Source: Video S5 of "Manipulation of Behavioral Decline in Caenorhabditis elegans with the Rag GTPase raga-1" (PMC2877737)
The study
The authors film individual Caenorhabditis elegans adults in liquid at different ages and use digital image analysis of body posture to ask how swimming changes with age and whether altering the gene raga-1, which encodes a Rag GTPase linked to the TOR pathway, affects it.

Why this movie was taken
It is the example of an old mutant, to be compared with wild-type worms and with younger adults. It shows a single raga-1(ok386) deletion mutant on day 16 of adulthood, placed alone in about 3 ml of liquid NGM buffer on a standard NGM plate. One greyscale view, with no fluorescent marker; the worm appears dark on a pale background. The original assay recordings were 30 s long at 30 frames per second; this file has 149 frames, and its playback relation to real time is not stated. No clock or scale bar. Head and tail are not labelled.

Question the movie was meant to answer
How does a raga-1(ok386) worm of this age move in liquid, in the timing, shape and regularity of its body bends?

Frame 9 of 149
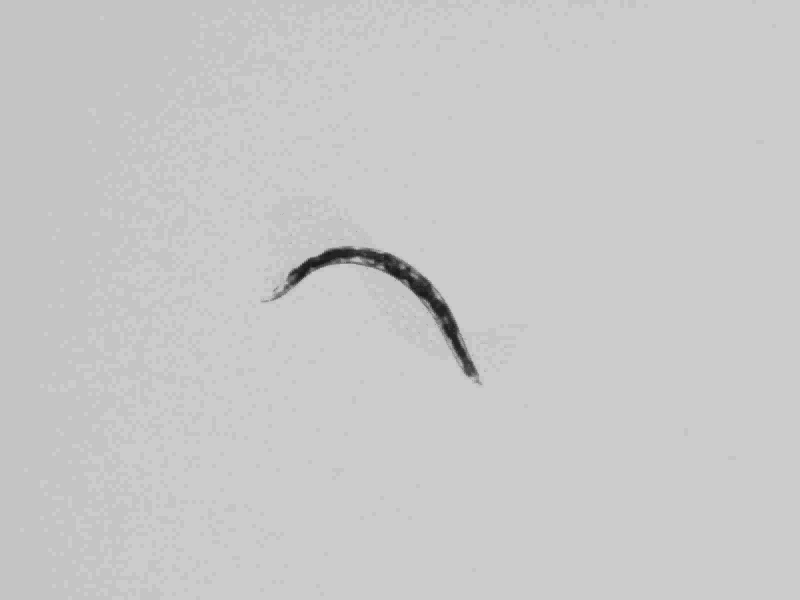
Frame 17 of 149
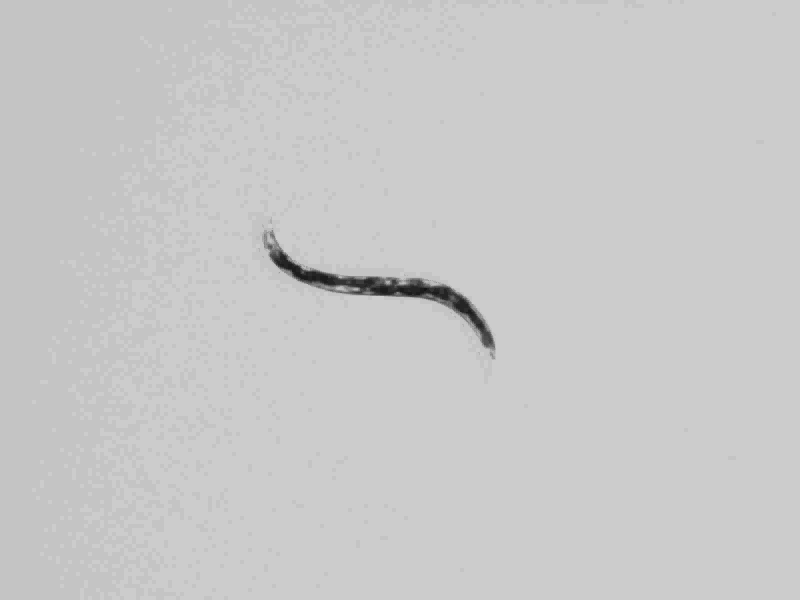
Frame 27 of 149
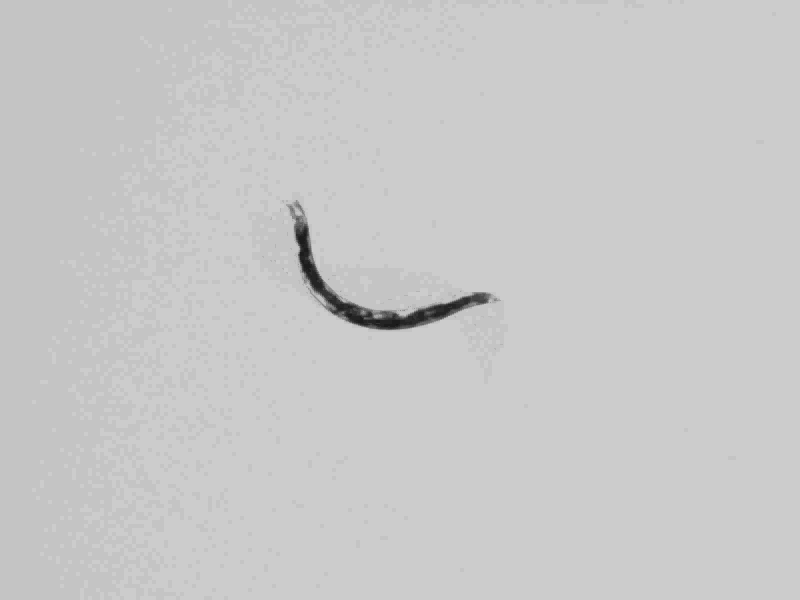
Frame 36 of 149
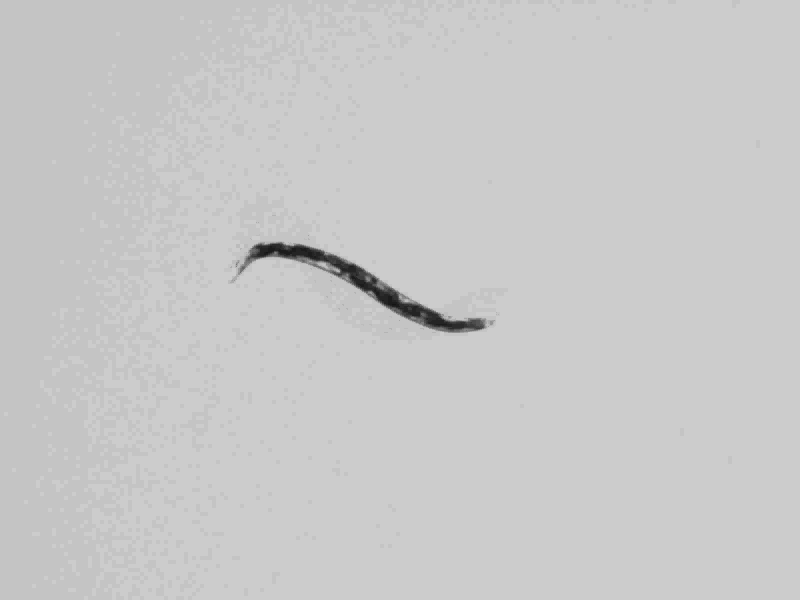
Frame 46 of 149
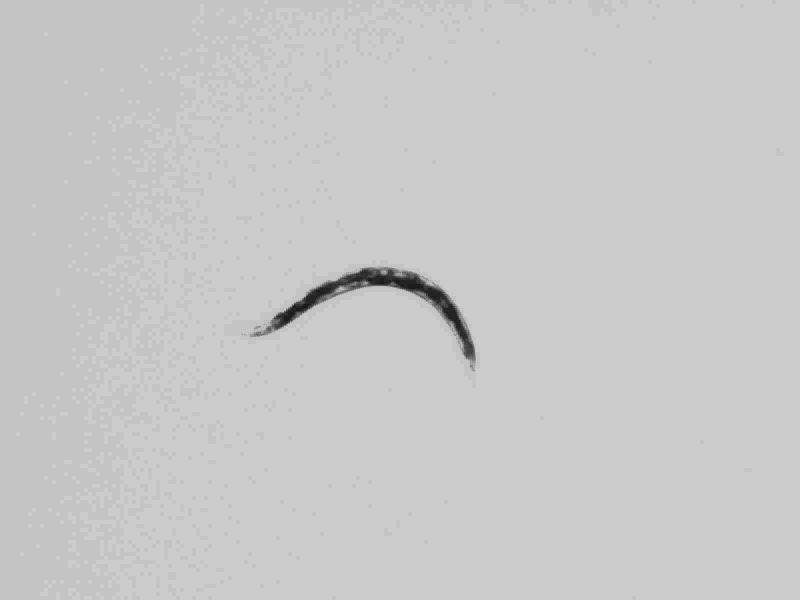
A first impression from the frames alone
The swimming worm turns steadily toward one side, by roughly 14 degrees per cycle. The notes follow bends but not heading. I compared the end-to-end body axis between matching C postures, by eye on the contact sheets. In odd-numbered bends (about frames 9, 43-46, 76, 106, 136) it tilts by roughly +21, +6, -7, -23 and -36 degrees. In even-numbered bends (about frames 30, 61, 91, 121, 149) it tilts by roughly +21, +7, -8, -23 and -34 degrees. Each value is good to a few degrees, but the two independent series agree. The axis rotates almost evenly, by about 55 degrees over four cycles. If the pale end leads, the worm veers toward the concave side of the deeper, odd-numbered bends. Curvature bias is known to steer undulating worms, so the unequal strokes are probably acting as a continuous turn and not merely as noise in aged muscle. The rotation is present before, during and after the drift that ended near frame 107, so that drift alone is a poor explanation. A slow vortex in the liquid remains possible, because one particle cannot report rotation.

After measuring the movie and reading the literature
Swimming worms keep turning one way
An old mutant worm swimming in liquid turned about 14 degrees to the same side in each of four stroke cycles, as three of four other testable worms in the study also tended to do, but its turning did not follow how lopsided its bends were, so the cause is open.

Two tests that the claim needs did not go its way. In this worm, turning does not track bending bias from window to window (r = 0.01). And no speck test is usable after frame 64: three late windows are at chance, and one contrary match rotates 7 degrees.

What is seen is firm. The day-16 raga-1 mutant turned to the same side in 4 of 4 cycles, by 12.6, 15.1, 16.8 and 13.3 degrees. The bending wave starts at the pale end, so that end leads, and the worm veers toward the concave side of the odd bends. The first reader measured this well.

Was it a swirl? Faint specks shift together between frames 19 and 64 without rotating, to within a degree in 3 of 3 windows, each better than 60 of 60 scrambled fields, while the worm turned 35 degrees. That makes a vortex unlikely for this stretch. The specks' depth is unknown, so a swirl above specks resting on the agar remains possible.

Was it lopsided bending? The bias points the right way in 4 of 4 cycles, but the first cycle has almost none and turns just as far. Drag physics on the measured shapes gives 4 to 22 degrees over four cycles, depending on the drag ratio, against 58 observed. That simple model ignores walls, inertia and roll.

Other movies cut both ways. Three of four testable worms also turn mainly one way: 10 of 10 cycles in a young mutant, 6 of 7 in a young wild type, 3 of 3 in a day-6 raga-1(GF) worm; a day-1 raga-1(GF) worm does not turn steadily. Only one of those three turns in the direction of its average bias. Yet within 4 of 4 of these worms, turning rises and falls with bias (r 0.35-0.71). Bias therefore seems to adjust turning without setting it. What sets it, perhaps roll or a wall, is untested. One worm per group says nothing about age or genotype.

The source paper works in body coordinates. Figures 1, 2, S1 and S4 and the passages read show no heading. The nearest opened paper, PMC3391229, already notes rotational drift of swimming worms and leaves their turning strategy open; CeleST measures bending asymmetry with age. What remains new is a per-cycle rate in a few worms. A relevant paper on turning in swimming worms could not be opened.

Verdict: a real turn, probably the worm's own, of a known kind; its cause in this worm is not shown.

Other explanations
Slow vortex, about 12%. Against: 3 of 3 chance-tested windows in frames 19-64 show no speck rotation. For: later frames are untested, one late match rotates 7.0 deg, and specks may lie on the agar below a local swirl. Stage or fluid translation alone, about 3%: it is real in frames 31-109 but translation does not rotate a body, and rotation occurs outside it. Curvature bias as the whole cause, about 10%: predicted turn 2.6- to 13-fold too small and r = 0.01 within the worm; simple drag theory may underestimate turning, and day-6 raga-1(GF) fits better (predicted -15 to -26, observed -32.5 deg/cycle). Tracing error: unlikely, as end-to-end axis and mean tangent agree. Ageing or genotype effect: cannot be judged from one worm per group; young worms turn too, at about 6-7 deg/cycle.

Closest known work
Nearest opened: PMC3391229 (passages): swimming worms undergo significant translational and rotational drift relative to the fluid, and whether swimmers turn as crawlers do needs more analysis. Left as new: a measured, same-sign rate per cycle set against non-rotating specks. PMC4102393 CeleST (passages): swimming Asymmetry, mean curvature per stroke, rises with age in wild type; the passages do not relate it to heading. PMC2982830 (search abstract only): continuous orientation change in crawling worms. PMC2724359 on turning in swimming worms could not be opened, so overlap is unchecked.

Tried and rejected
A check gave no output; a check traced without the pale head tip and predicted -9 to +1.5 deg of turn (against bias as cause), redone with the head in a check. A check's 184.7 deg cycle is an orientation flip, fixed in a check. Earlier speck fits had no chance test; automatic fits in a check gave -1.33, -1.71 and -8.20 deg in late windows. With looser detection even the good windows barely beat random shifts (6 vs up to 5; 5 vs up to 3), so I rely only on the clean-region test. In the day-1 mutant 16-17 specks matched without rotation, but in a check only frames 64-79 beat scrambles (5 specks, 0 of 6); 79-94 did not (2 of 6). In day-6 raga-1(GF) one window shows specks rotating +0.94+-0.27 deg, opposite to the worm (no null). Per-cycle correlations in a check (r 0.61-0.97) share phase markers, so the sliding-window values of a check are used. Phase-locking of residual rotation is not used: steady rotation plus an underestimated stroke looks the same.

